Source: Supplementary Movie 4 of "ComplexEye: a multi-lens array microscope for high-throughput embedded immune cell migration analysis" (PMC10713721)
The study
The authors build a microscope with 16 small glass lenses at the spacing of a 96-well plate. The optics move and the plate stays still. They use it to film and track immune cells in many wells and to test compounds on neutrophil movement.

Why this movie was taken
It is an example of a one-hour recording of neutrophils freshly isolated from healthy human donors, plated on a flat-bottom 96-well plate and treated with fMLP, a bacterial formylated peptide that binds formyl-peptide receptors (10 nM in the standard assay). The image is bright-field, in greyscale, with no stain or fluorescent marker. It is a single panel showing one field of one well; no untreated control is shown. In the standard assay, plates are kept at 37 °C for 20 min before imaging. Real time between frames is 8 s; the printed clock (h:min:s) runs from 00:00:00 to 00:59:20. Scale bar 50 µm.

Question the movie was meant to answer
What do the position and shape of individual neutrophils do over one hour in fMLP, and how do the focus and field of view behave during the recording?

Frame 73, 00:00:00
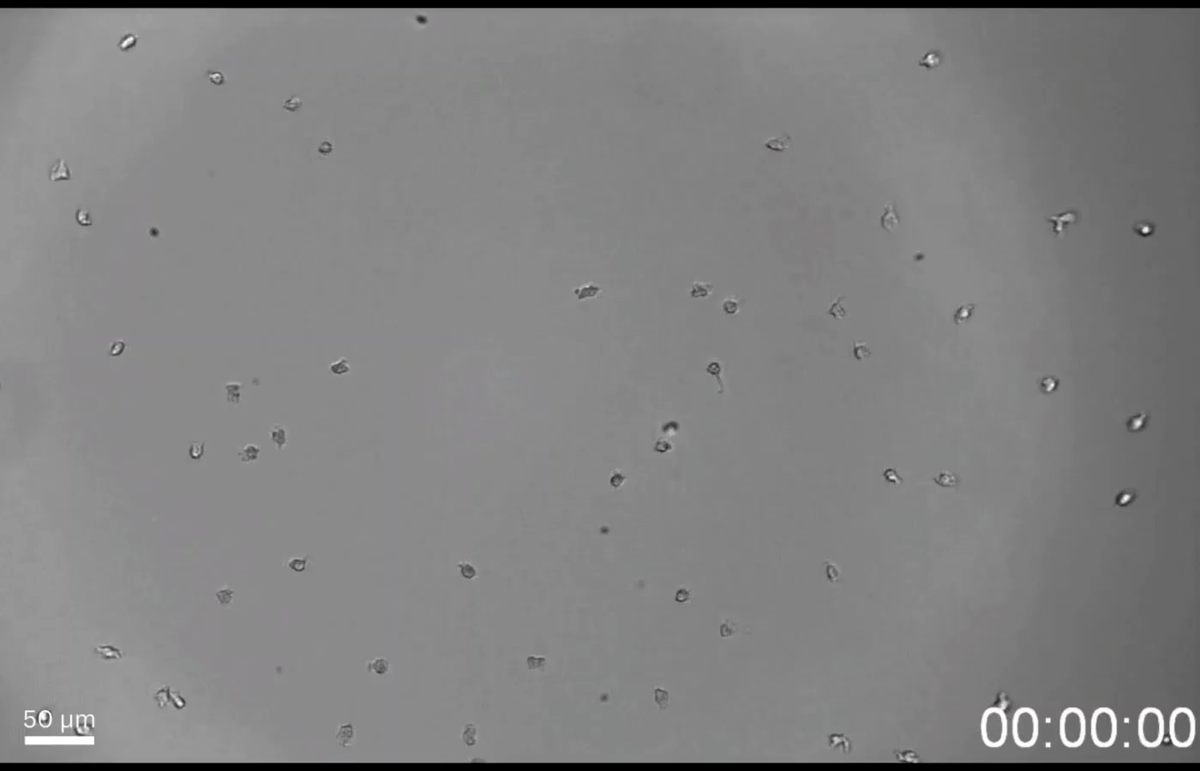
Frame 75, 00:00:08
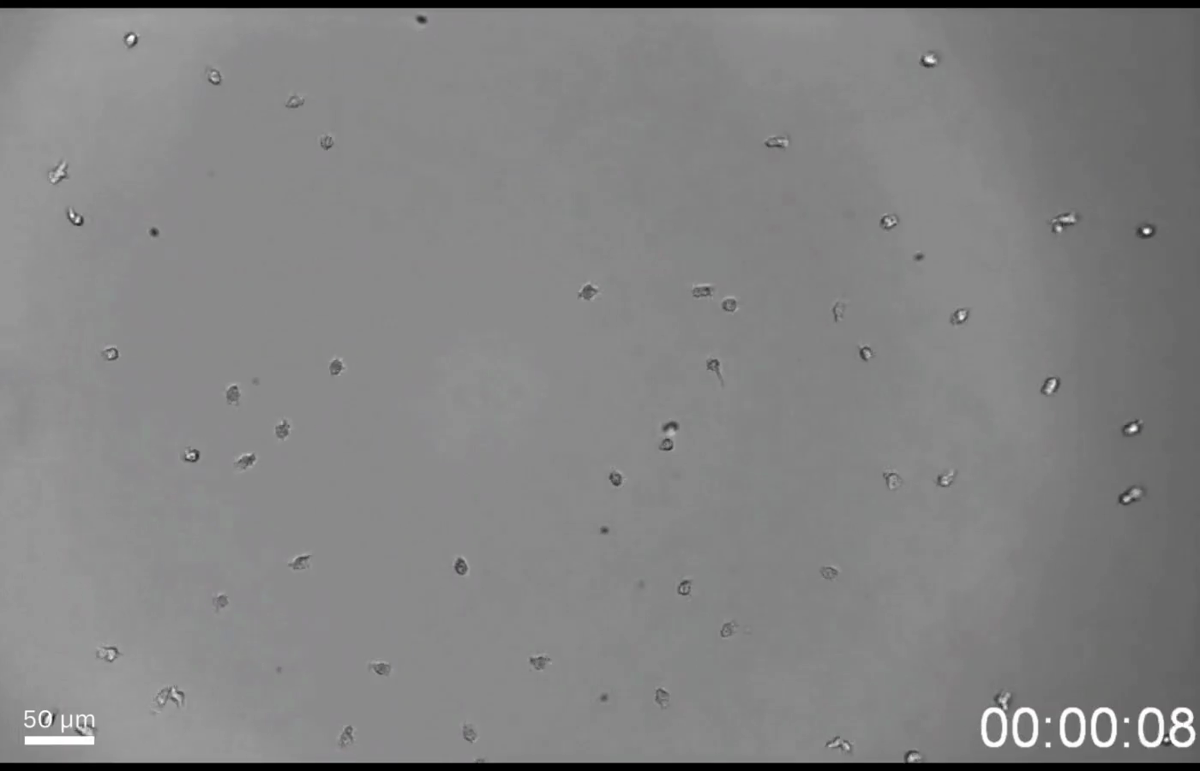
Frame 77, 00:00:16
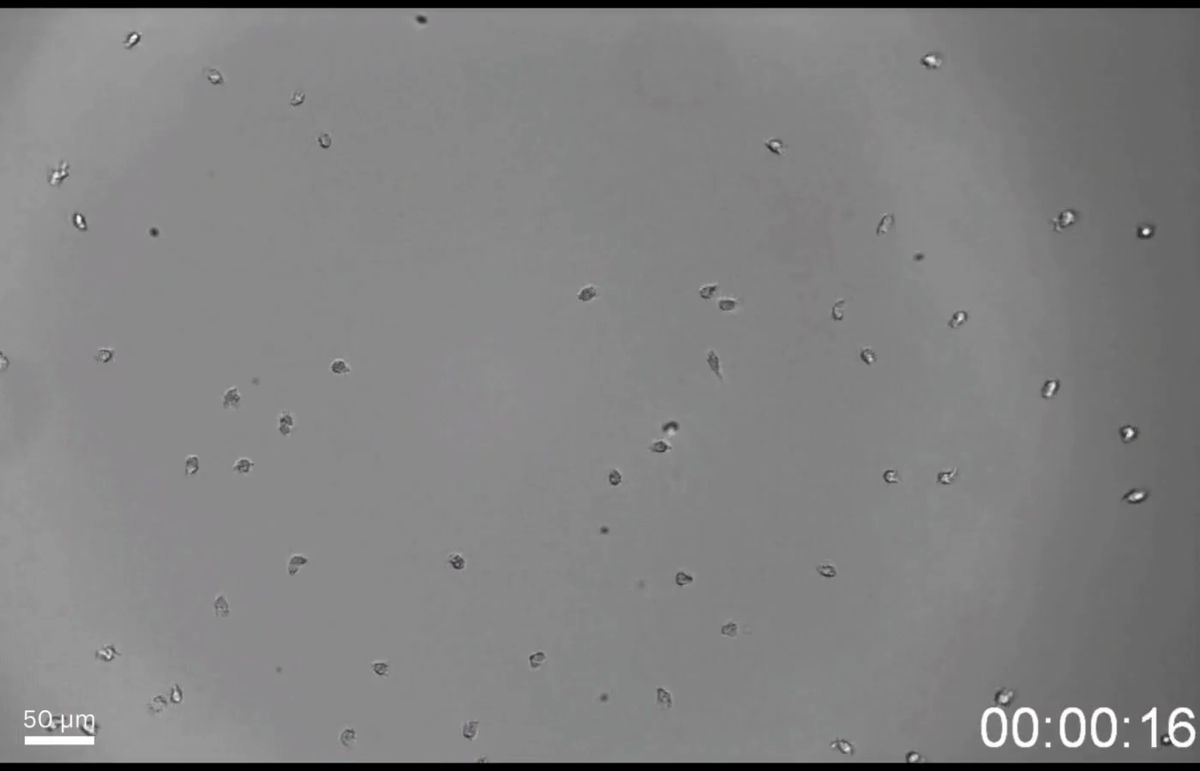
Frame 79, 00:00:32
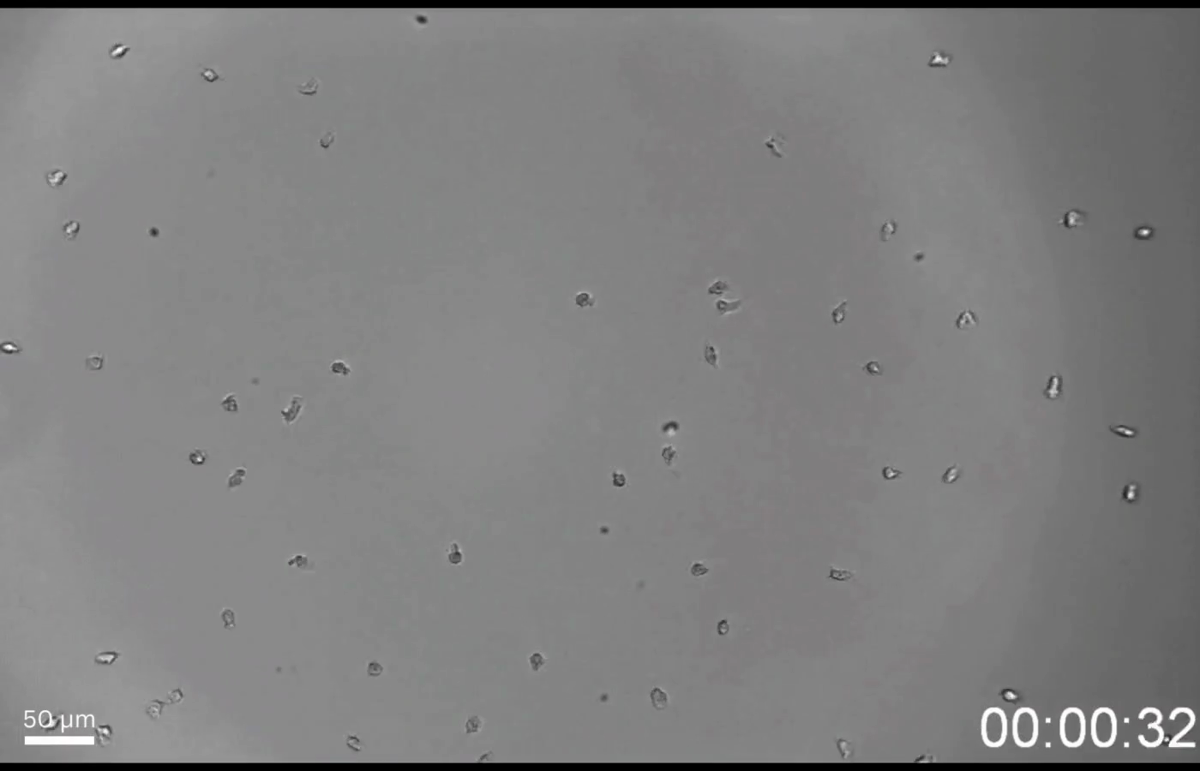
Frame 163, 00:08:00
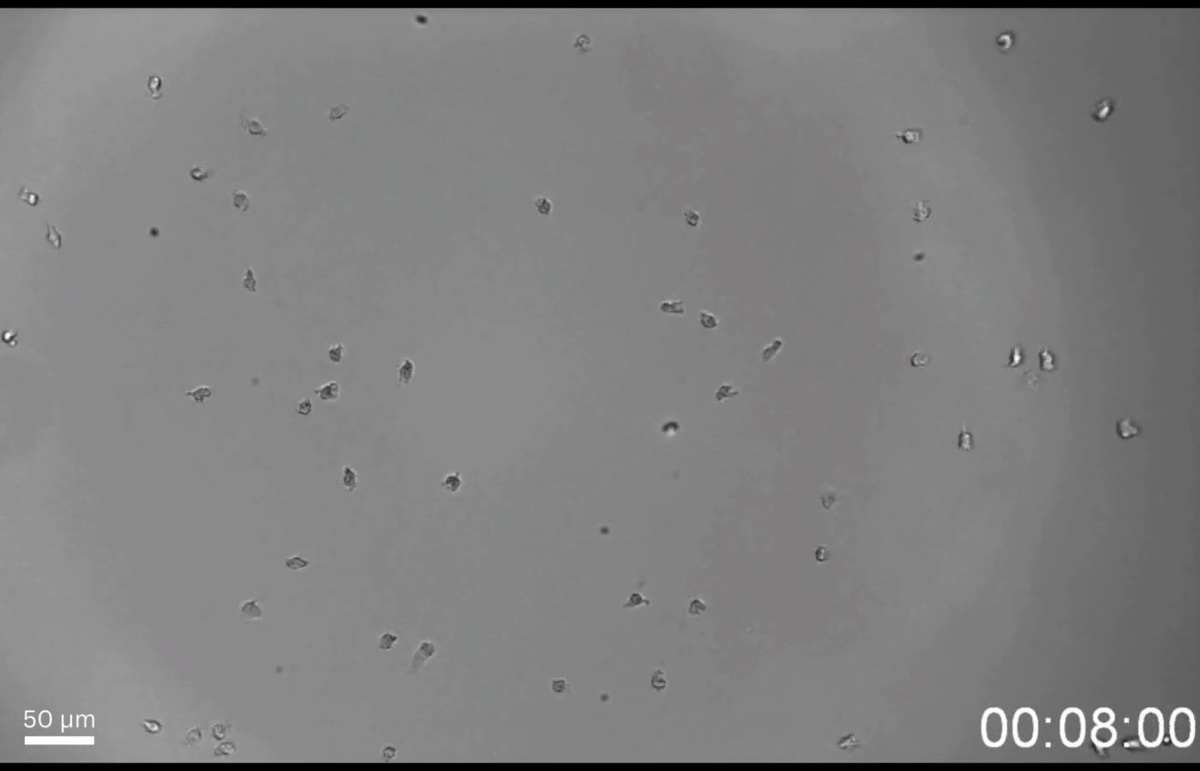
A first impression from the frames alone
A neutrophil remodels its outline almost continuously but probably holds one spot for about 27 min, creeps for about 18 min more, then crawls away. Seen: a cell occupies the same site, within roughly 10-15 µm, in successive samples from 00:00:00 to 27:12. Its shape varies among crescent, angular, compact and ring-like with a pale centre. It then creeps only about 40 µm by 45:28 and covers roughly 45-50 µm in the next 4 min, leaving the close-up. The notes follow this cell in place only over the early minutes (probably the one in notes 3 and 4) and the summary treats lasting arrest as essentially one round cell. Inference: this would be a second kind of arrest, active at the edge but without effective traction, and reversible after tens of minutes, unlike the quiescent round cell. Persistent competition between fronts, strong integrin anchoring or delayed fMLP responsiveness could explain it. Identity could have been exchanged during contacts near 16:48-17:36 and 20:16-23:36.

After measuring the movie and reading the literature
A neutrophil moves actively but stays in place
One white blood cell exposed to a bacterial peptide keeps changing shape and shuffling at ordinary speed over one spot about 20 µm wide for 17 minutes (27 if it is the same cell throughout), then makes two shorter stops and crawls away; what holds it there was not tested.

Two limits come first. The stay of 27 min as one cell cannot be proved, and no test here identifies its cause.

The core observation holds. At one site (about x 288, y 562) a neutrophil changes outline almost continuously while staying put. Up to 17 min its step speed is 19.3 µm/min, like the median of 63 tracks (19.6), yet its mean squared displacement is flat near 60 µm² from 1 to 13 min, whereas the population median rises to thousands. Some of that step speed may be outline flicker. The quiet round cell differs: 2.3 µm/min, plateau 12 µm².

Identity was followed by eye through two of three contacts. At 17:12-17:20 either the visitor moved about 28 µm in 8 s or two cells exchanged; the automatic linker chose exchange. The stay is secure for 17 min and only possible for 27. The later 'creep' is two further stops joined by hops, then 50 µm in about 4 min.

A physical hold is my preferred inference, at about even odds. A point stays under the cell in 98-99% of frames against 87-88% after shuffling, and stop 3 shows the same. But two later windows at the first site and stop 2 show nothing, with the null near its ceiling, and the test is clear in none of three other active cells. A static body with competing fronts would also pass. Delayed fMLP response is unlikely, as the cell is active from the first frame.

Three other cells, tracks 27, 43 and 64, have stays at 18-21 µm/min with plateaus near 70-95 µm²; image strips were viewed for 27 and 43 only, and both include contacts or shifts of site. By an automatic rule 21 of 64 tracks here are active-confined for at least 6 min. In Movie 7 the counts are 71 of 144 in fMLP and 18 of 67 in PBS, so the behaviour is not exclusive to fMLP; these tracks were not checked by eye. Movie 5 gave no result.

The passages and figures read in the source (Figs 3 and 5) give population speed and percent moving, and mention pausing generally. The nearest opened paper shows infected neutrophils with an unretracted, elongated rear. What remains new is a compact, reversible, active stay in an uninfected cell: a new case of known stop-and-go behaviour. Raw frames through 17:12-17:20 and adhesion imaging would decide.

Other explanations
1. Competing fronts with frequent re-orientation and no physical hold: 0.35. For: varied, often bipolar outlines; footprint test clear in only 1 of 4 active cells. Against: position should then spread slowly, yet MSD does not rise from 1 to 13 min.
2. One exchange of cells at 17:12-17:20: about 0.45. It shortens the stay to 17 min but leaves the plateau. If true, one spot held two cells in turn (inference).
3. Delayed fMLP responsiveness: under 0.05; active at population step speed from the first frame.
4. Drift, focus or segmentation artefact: under 0.05. The round cell stays put and quiet or static objects give 2-5 µm/min. Shape change itself moves the centroid, so part of the 19 µm/min may be outline flicker rather than travel; this was not separated.
5. Dying or quiescent cell: excluded by shape change and later crawling.
6. Visible debris as anchor: not seen.
Rivals 2 and 1 or the preferred reading can hold together.

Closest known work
Opened: PMC9630475 (passages), the nearest. Infected human neutrophils orient and extend fronts but fail to retract the uropod and become elongated. Same: active front, poor movement. Differs: infection or inhibitors, gradients, elongation. Left as new: a compact, uninfected cell in uniform fMLP, confined for 17 min at ordinary step speed, then released; a held rear is not shown here.
Opened: PMC10713721 (source passages); mentions pausing only generally.
Not opened, abstract openings only: PMC3808352 (filamin-A and uropod retraction), PMC10150694 (competing fronts in branching channels), PMC10553818 (Rac negative feedback and re-orientation).
Four searches, two aimed directly at confinement, so absence from print is not established.

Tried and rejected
Clock jump or missing frame at 17:12-17:20: not found. Counting every long-dwelling automatic track: rejected; several are static spots or quiet round cells. Visible particle at the site: not seen. Footprint test as general proof of anchoring: failed to support it in tracks 27 and 43 (null 0.98-0.99), marginal in 64, negative in quiet cell 15 (p 0.43). Drift check on two static spots returned no usable values. Movie 5 and the compound panels of Movie 7: no result, memory error. Not run: edge activity against displacement, the first reader's suggested plot; bimodality of stall durations across wells.

